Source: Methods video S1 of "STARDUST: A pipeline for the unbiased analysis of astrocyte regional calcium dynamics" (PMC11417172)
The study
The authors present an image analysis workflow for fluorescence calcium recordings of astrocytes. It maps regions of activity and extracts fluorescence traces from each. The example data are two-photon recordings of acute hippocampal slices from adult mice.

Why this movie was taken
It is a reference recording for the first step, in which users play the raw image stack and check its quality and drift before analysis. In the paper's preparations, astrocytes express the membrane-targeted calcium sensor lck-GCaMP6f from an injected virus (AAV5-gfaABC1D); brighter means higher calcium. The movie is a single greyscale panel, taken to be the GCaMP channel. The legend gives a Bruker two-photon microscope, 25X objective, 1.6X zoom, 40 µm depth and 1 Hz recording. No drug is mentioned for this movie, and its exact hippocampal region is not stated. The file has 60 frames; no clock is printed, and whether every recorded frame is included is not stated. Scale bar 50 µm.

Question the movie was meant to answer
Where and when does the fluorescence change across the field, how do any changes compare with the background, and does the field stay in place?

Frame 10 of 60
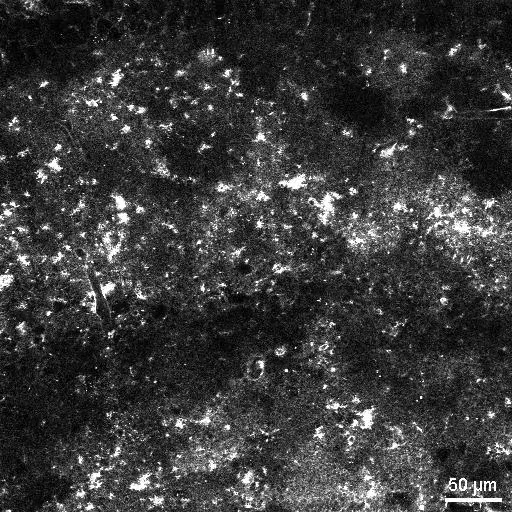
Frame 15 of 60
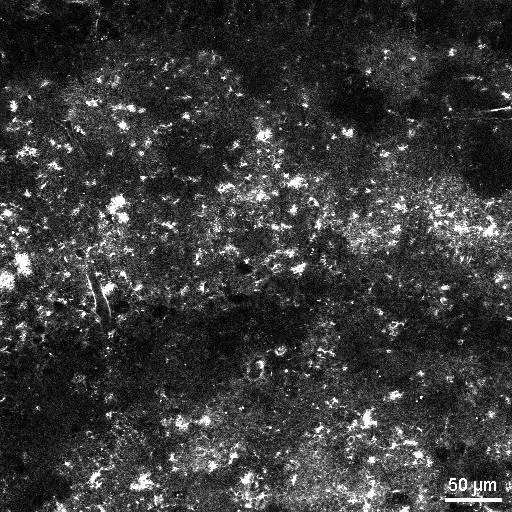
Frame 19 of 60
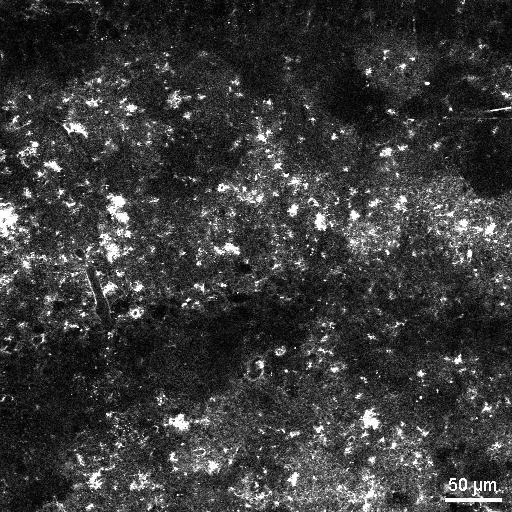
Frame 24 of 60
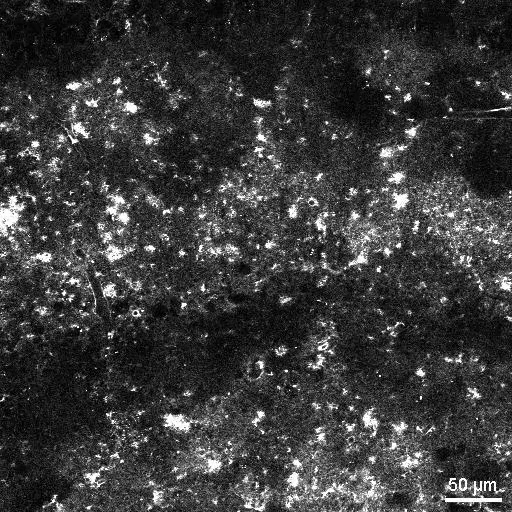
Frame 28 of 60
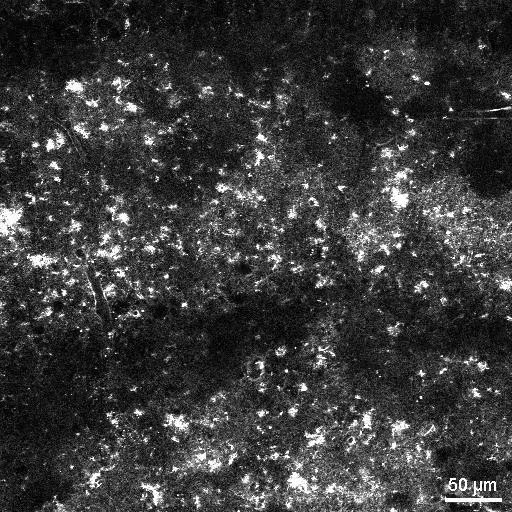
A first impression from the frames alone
Activity appears to hand back and forth between two ends of one strip. The strip shows several linked episodes. Two large sites at its vessel-side end are bright at about frames 10-16. As they fade, a site at its upper end flares at about frame 17 and stays raised for more than 20 frames. At frames 45-51 the lit region extends from that upper end back down to the vessel-side end, and at frames 58-60 the vessel-side end refills. The notes link only the last two. A plausible reading is one branch system where local depletion and recovery of stores decide which end can fire, with the long plateau needing sustained entry or release. The long upper plateau is itself unusual beside the typical 5-10 s events.

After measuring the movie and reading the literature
Calcium sites at one edge do not alternate
At the left edge of this brain-slice movie several neighbouring calcium flashes, one lasting about half a minute, follow one another, but they overlap in time and change position from episode to episode, so they are not two ends of one strip taking turns.

Astrocytes in slices flicker with local calcium events. A reader saw a strip at the left edge whose two ends seemed to take turns. What cannot be tested comes first: the movie has no cell marker and no drug, so neither one branch nor store depletion can be examined, and there is only one strip and one cycle.

The events are real. The field is stable to 0.3 px without splices. Two lower sites are bright at about frames 10-19, the upper site at 16-50, a mid-strip zone at 46-51 and again by 60.

The turn-taking is not there. Of three transitions, one fits, and only for one of the two lower sites. The upper site is bright while both lower sites still are, and stays bright when the strip lights. The lower 'end' moves: one early patch shares no pixels with any other event, the other shares 83 of 257 px with the strip event; only the 47-50 and 59-60 events largely coincide. At 46-51 there is a spread toward the vessel over about 1.5 s, but sites further along rise earlier; in the refill, the middle fills last.

Controls mostly say the sequence is ordinary. Upper-lower correlations sit at the 25th and 60th percentiles of 1,321 matched pairs, and 80% of 157 sites have a relay partner nearby. Field-wide handovers are not in excess in this movie (240; chance 246-302) or the other (80; chance 55-89). However, injected handovers were found reliably only when about 40% of the main movie's sites took part, so a rare rule is not excluded. One measurement went the other way: lagged anticorrelation is at the 1st to 2nd percentile of matched pairs. Some 9-14% of far sites match it with the upper site, almost none with the lower sites, and it occurs at a nine-frame lag rather than at a handover. It mainly marks how large and long the upper step is.

That step, 35 frames at half-maximum, exceeds the 25-frame longest of 165 uncensored main events. Saturation and re-firing sub-sites lengthen it, though one sub-site stays up throughout. The paper's histogram, measured baseline to baseline, extends beyond 100 s, and evoked plateaus with a store-entry explanation are described.

I judge this most likely neighbouring microdomain events in coincidental order (about 70%), next a loosely coupled territory (about 20%). The paper treats sites as independent by assumption and does not, in the passages and figures I saw, describe this strip.

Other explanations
(1) One astrocyte territory with weakly coupled microdomains but no alternation: about 0.20. For: strip and refill share 399 px, A and strip share 297 px, neighbouring strip sites rise within about 1.5 s. Against: C shares 0 px with any other event and sites further along rise out of order; no cell outline.
(2) One branch whose two ends alternate through local store depletion and recovery (first reader): about 0.05. For: adjacency, spread toward the vessel, the 9-frame lagged anticorrelation. Against: 1 of 3 transitions fits, A stays lit with the strip, the lower footprint changes. Mechanism untested.
(3) Drift, focus or splice artefact: about 0.02. Drift at most 0.3 px; but the site touches the image border.
(4) Other, including activity entering from outside the field or plane: about 0.03; untestable.
Not exclusive: display clipping (64% saturated pixels) and summed sub-sites lengthen the apparent plateau, but do not explain all of it, since (9,218) stays up 16-54.

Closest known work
Nearest, opened: PMC11417172 itself: same preparation, local sites treated as independent, durations averaging 20.1 s with a tail beyond 100 s. It does not analyse order between sites. What is left as new: only the description of this one strip's sequence, which fails as alternation.
PMC5660282 (opened): ATP-evoked cortical responses include plateau and long-lasting types; blocking store-operated entry removes plateaus in the model. Same: plateaus are known. Differs: evoked, cortex, no two-end sequence.
PMC6726244 (opened): stochastic spontaneous signals in fine processes (model and organotypic hippocampal culture), width about 2.7 s; much shorter events.
PMC8533159 (opened): review of heterogeneous microdomain events and entry routes.
PMC11089000, PMC11649242: seen in search listings only; spread of local signals to soma or whole cell. PMC3639581 and PMC4429056 could not be opened.

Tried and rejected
The first site-detection pass matched A, M and C to wrong neighbouring peaks and fragmented events; its pair values are discarded and were redone with exact ROIs; its footprint overlaps are kept. Field-wide handover count: no excess in either movie, but the positive control shows it misses rules affecting about 10% of sites in the main movie, so it is no longer used as strong evidence. Lagged anticorrelation: unusual among matched pairs; with A fixed it is matched by 9-14% of far sites, with B or C fixed by almost none, so it is not fully dismissed. A single travelling front: half-rise times not monotonic. Drift, bleaching and splices not seen; clipping kept as a contributor. The first reader's 5-10 s as typical agrees with this movie's half-width (median main event 8 frames), not with the paper's baseline-to-baseline mean of 20.1 s.

